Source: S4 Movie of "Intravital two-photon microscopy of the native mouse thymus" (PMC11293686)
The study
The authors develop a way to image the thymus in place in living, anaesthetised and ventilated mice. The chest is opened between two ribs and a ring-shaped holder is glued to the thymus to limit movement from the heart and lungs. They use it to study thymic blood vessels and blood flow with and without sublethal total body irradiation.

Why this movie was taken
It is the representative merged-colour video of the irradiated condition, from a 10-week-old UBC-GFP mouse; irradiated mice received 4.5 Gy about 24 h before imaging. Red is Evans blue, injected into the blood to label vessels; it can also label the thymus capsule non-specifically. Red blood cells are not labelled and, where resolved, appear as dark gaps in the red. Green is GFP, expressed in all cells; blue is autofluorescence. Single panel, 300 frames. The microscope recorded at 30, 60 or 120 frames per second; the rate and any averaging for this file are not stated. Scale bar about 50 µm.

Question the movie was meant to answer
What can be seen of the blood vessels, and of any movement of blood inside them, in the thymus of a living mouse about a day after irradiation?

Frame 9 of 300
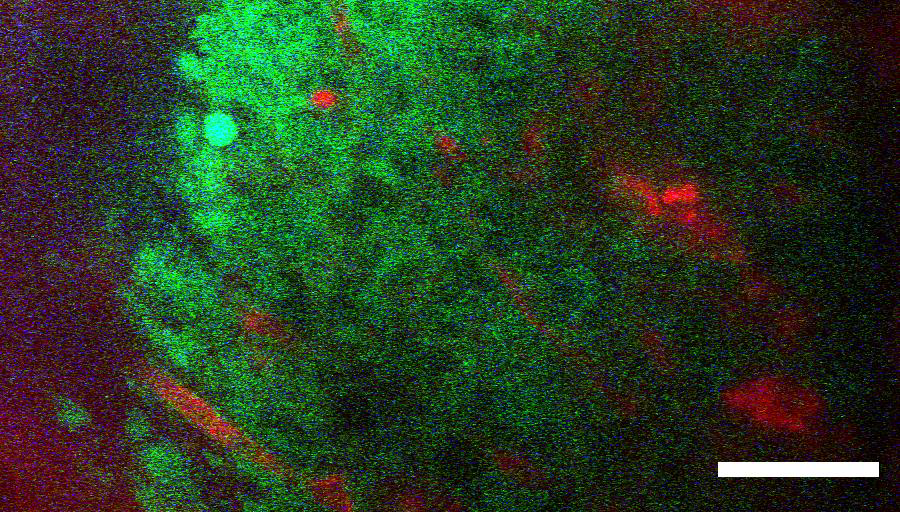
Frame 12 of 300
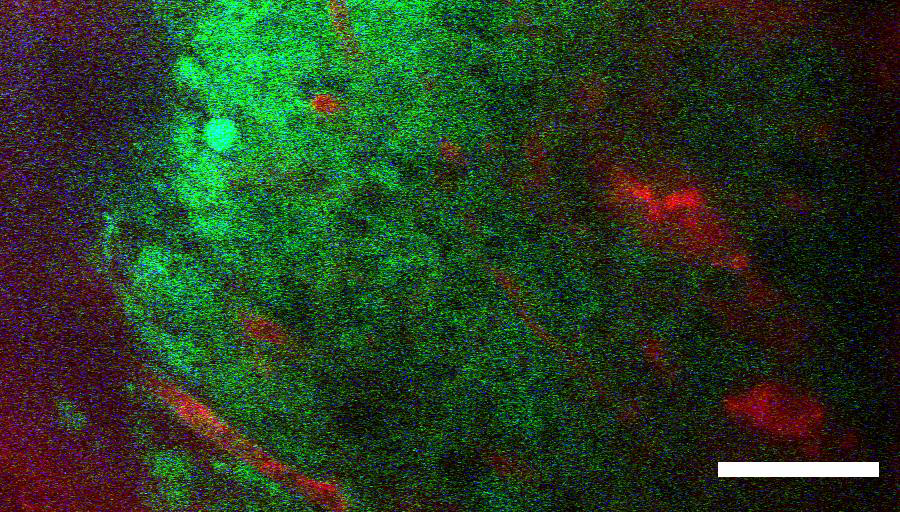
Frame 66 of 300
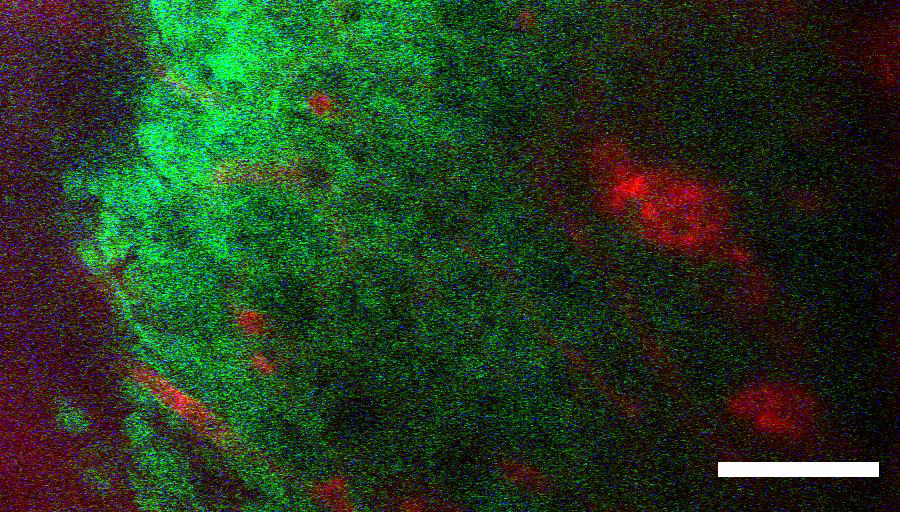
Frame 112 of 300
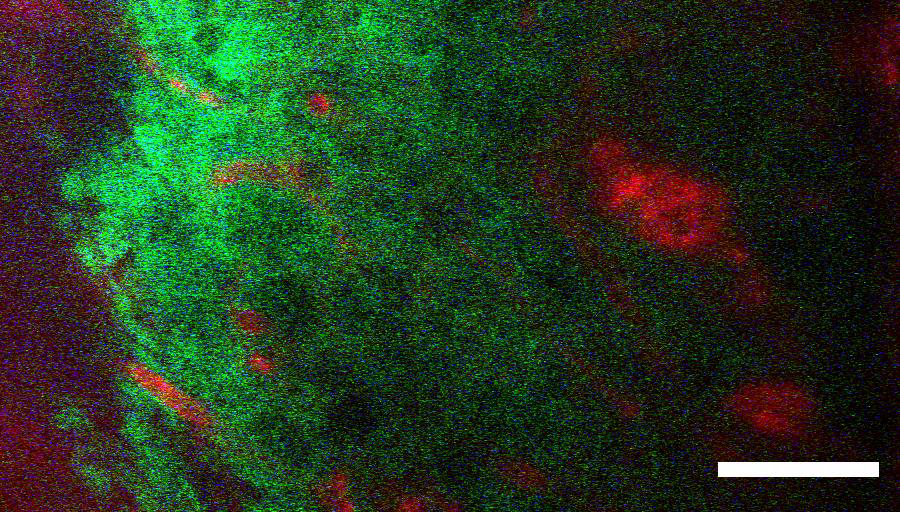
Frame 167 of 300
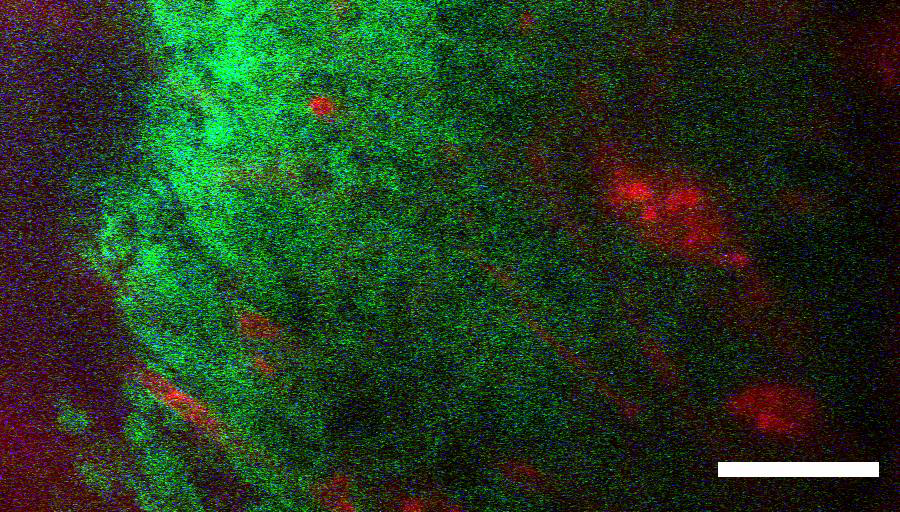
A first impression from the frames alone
The round profile and short edge vessel appear to be two limbs joining at the fork that feeds the inward-flowing capillary. Seen in frames: in deeper sections (9, 43, 120, 188) a round dye-filled profile sits just below a short separate vessel segment. In intermediate sections (35, 69, 86, 231, 265) the two move closer. In shallower ones (103, 137, 171, 214, 248, 282) they meet as a Y, from which the upper capillary runs inward. The notes treat them as separate vessels. Established knowledge: thymic capillaries generally rise from the corticomedullary region, form arcades near the capsule and return inward. Inference: blood leaving the fork inward could be in the returning limb of such a loop, with one or both limbs supplying it. Flow direction in the limbs has not been measured, so a confluence and a split feed are both open.

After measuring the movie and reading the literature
Two capillary limbs join near the thymus surface
In one moving thymus, a round vessel profile and a short vessel turn out to be two arms of one near-surface capillary junction, and blood leaves it along the third arm, although flow in the two arms themselves could not be measured.

What failed comes first: flow in the two limbs, the test that would tell a confluence from a split feed, gave no direction in either limb, and no gap could be followed from a limb into the stem. Arterial or venous identity cannot be tested on this file. Everything below concerns one fork in one irradiated mouse.

The thymus in this recording rides through the focal plane many times, so each frame is a slice at a different depth. I ordered all 300 frames by phase, averaged them in 25 bins and read them as a pseudo-stack from deep cortex to capsule. Capsule fibres mark the shallow end; the spacing is uncalibrated.

In deeper slices a bright round profile sits below a separate short vessel. Toward the capsule they converge, touch and become a Y whose stem is the upper capillary. The weakest point between them rises from 17% of the dimmer vessel to 99-100% in bins 13-18, while one unconnected control pair stays at 3-5%. The ratio is lenient in bins 14-18, where the short limb is dim, but bin 13 has both ends bright. In unaveraged frames the bridge is present in 72 of 72 fork-phase frames and 4 of 108 deep frames. The observation is therefore confirmed: a three-way capillary junction of vessels about 6 um wide, with one limb plunging steeply, one leaving the field, and a stem that arches under the capsule and dips inward.

Blood in the stem moves away from the junction: gaps shift 14, 28 and 38 px over one, two and three frames (76, 49 and 30 pairs), with the same sign in both stroke halves and no matching shift in nearby green tissue (a check agrees). The halves differ in size, so the speed is approximate. At least one limb must supply the stem (inference).

Synthetic gaps of slightly lower contrast were recovered in both limbs near the fork, so the silence there is either real or due to tilt, which the test does not model. A second capillary carries gaps toward the edge, which would suit an arcade, but two others gave no motion, and no marker or traced end ties this stem to the venous side.

Such forks are ordinary. The untreated z-stack shows a round profile becoming a Y, Fig 2A and Fig 4 show the branched mesh, and S1 Fig B shows a Y appearing as a poorly stabilised plane sweeps. The text does not describe this fork; S2 Fig and the cleared models were not opened. Nine searches found no equivalent live measurement. It is a sound anatomical clarification of modest interest; line scans along each limb would settle the rest.

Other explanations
1. Separate vessels overlapping through axial blur. For: depth uncalibrated, the short landmark is dim in bins 14-18, and round to trunk dips to 0.76 in bin 17. Against: round to short is 1.0 in bin 13 with both ends bright, single frames show a clean Y, and the one unconnected control pair stays at 0.03-0.05. Probability 0.05.
2. Split feed: one limb supplies the trunk and the other limb. For: no limb flow measured; similar calibres. Against: nothing decisive. Probability 0.55.
3. The trunk is a returning (venous-side) limb of a cortical arcade. For: subcapsular and inward-flowing; a second capillary carries gaps toward the edge (-40 px at lag 1, -82 at lag 2). Against: two other vessels gave no direction, there is no marker and no end is traced; in a meshed bed direction does not show identity. Probability 0.35, untested.
4. Apparent trunk flow is tissue motion. Against: lag grows with interval, same sign in both stroke halves, no green shift. For: the two halves differ in size at lags 2 and 3 (23/31, 32/44), so some motion is mixed into the speed. Probability 0.03 for the direction; the speed is approximate.

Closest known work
PMC11293686 (source, opened) is nearest: same method, branched cortical capillaries and red-cell gap flow. What is left as new is only the tracing of one junction and the outflow direction at it.
PMC3672159 (opened at matching passages): fetal mouse thymus has a branched capillary network; it cites less branching in adult than neonatal thymus. No flow in a living adult.
PMC2270677 (opened at matching passages): adult mouse post-capillary venules deep in the cortex or at the corticomedullary junction, by marker. Fits blood returning inward; no flow or arcade tracing.
PMC4980457 (opened at matching passages): thymic portal endothelium near perivascular spaces; no capillary direction.
Search hits only, not opened: PMC8281811, PMC5780490.
The classical arcade description is established knowledge; nine searches found no openly readable primary source.

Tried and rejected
Limb flow: cross-correlation along each limb and position-by-position maps across the fork gave no consistent direction. A -44 px peak in the deep short limb (r 0.22, null 0.17) sat at the edge of the search range, reversed sign between stroke halves and vanished when the range was narrowed. A +31 px round-limb value (r 0.25, null 0.18) appeared in one of four windows and not at lag 2. The deep short-limb test is weak: at contrast 0.08 it recovered only 1-11 of 20 synthetic cases.
Limb-to-trunk crossing of gaps was tested across the fork and stayed below its null in all windows with usable pairs, so no gap was followed from a limb into the trunk.
Flow was not found in the middle capillary or the lower-left vessel.
A first flow script returned no output and was rerun lighter. In an earlier run the synthetic gaps in the trunk were masked by its real flow. Calibre-law arguments were not used because limbs differ too little for this resolution.

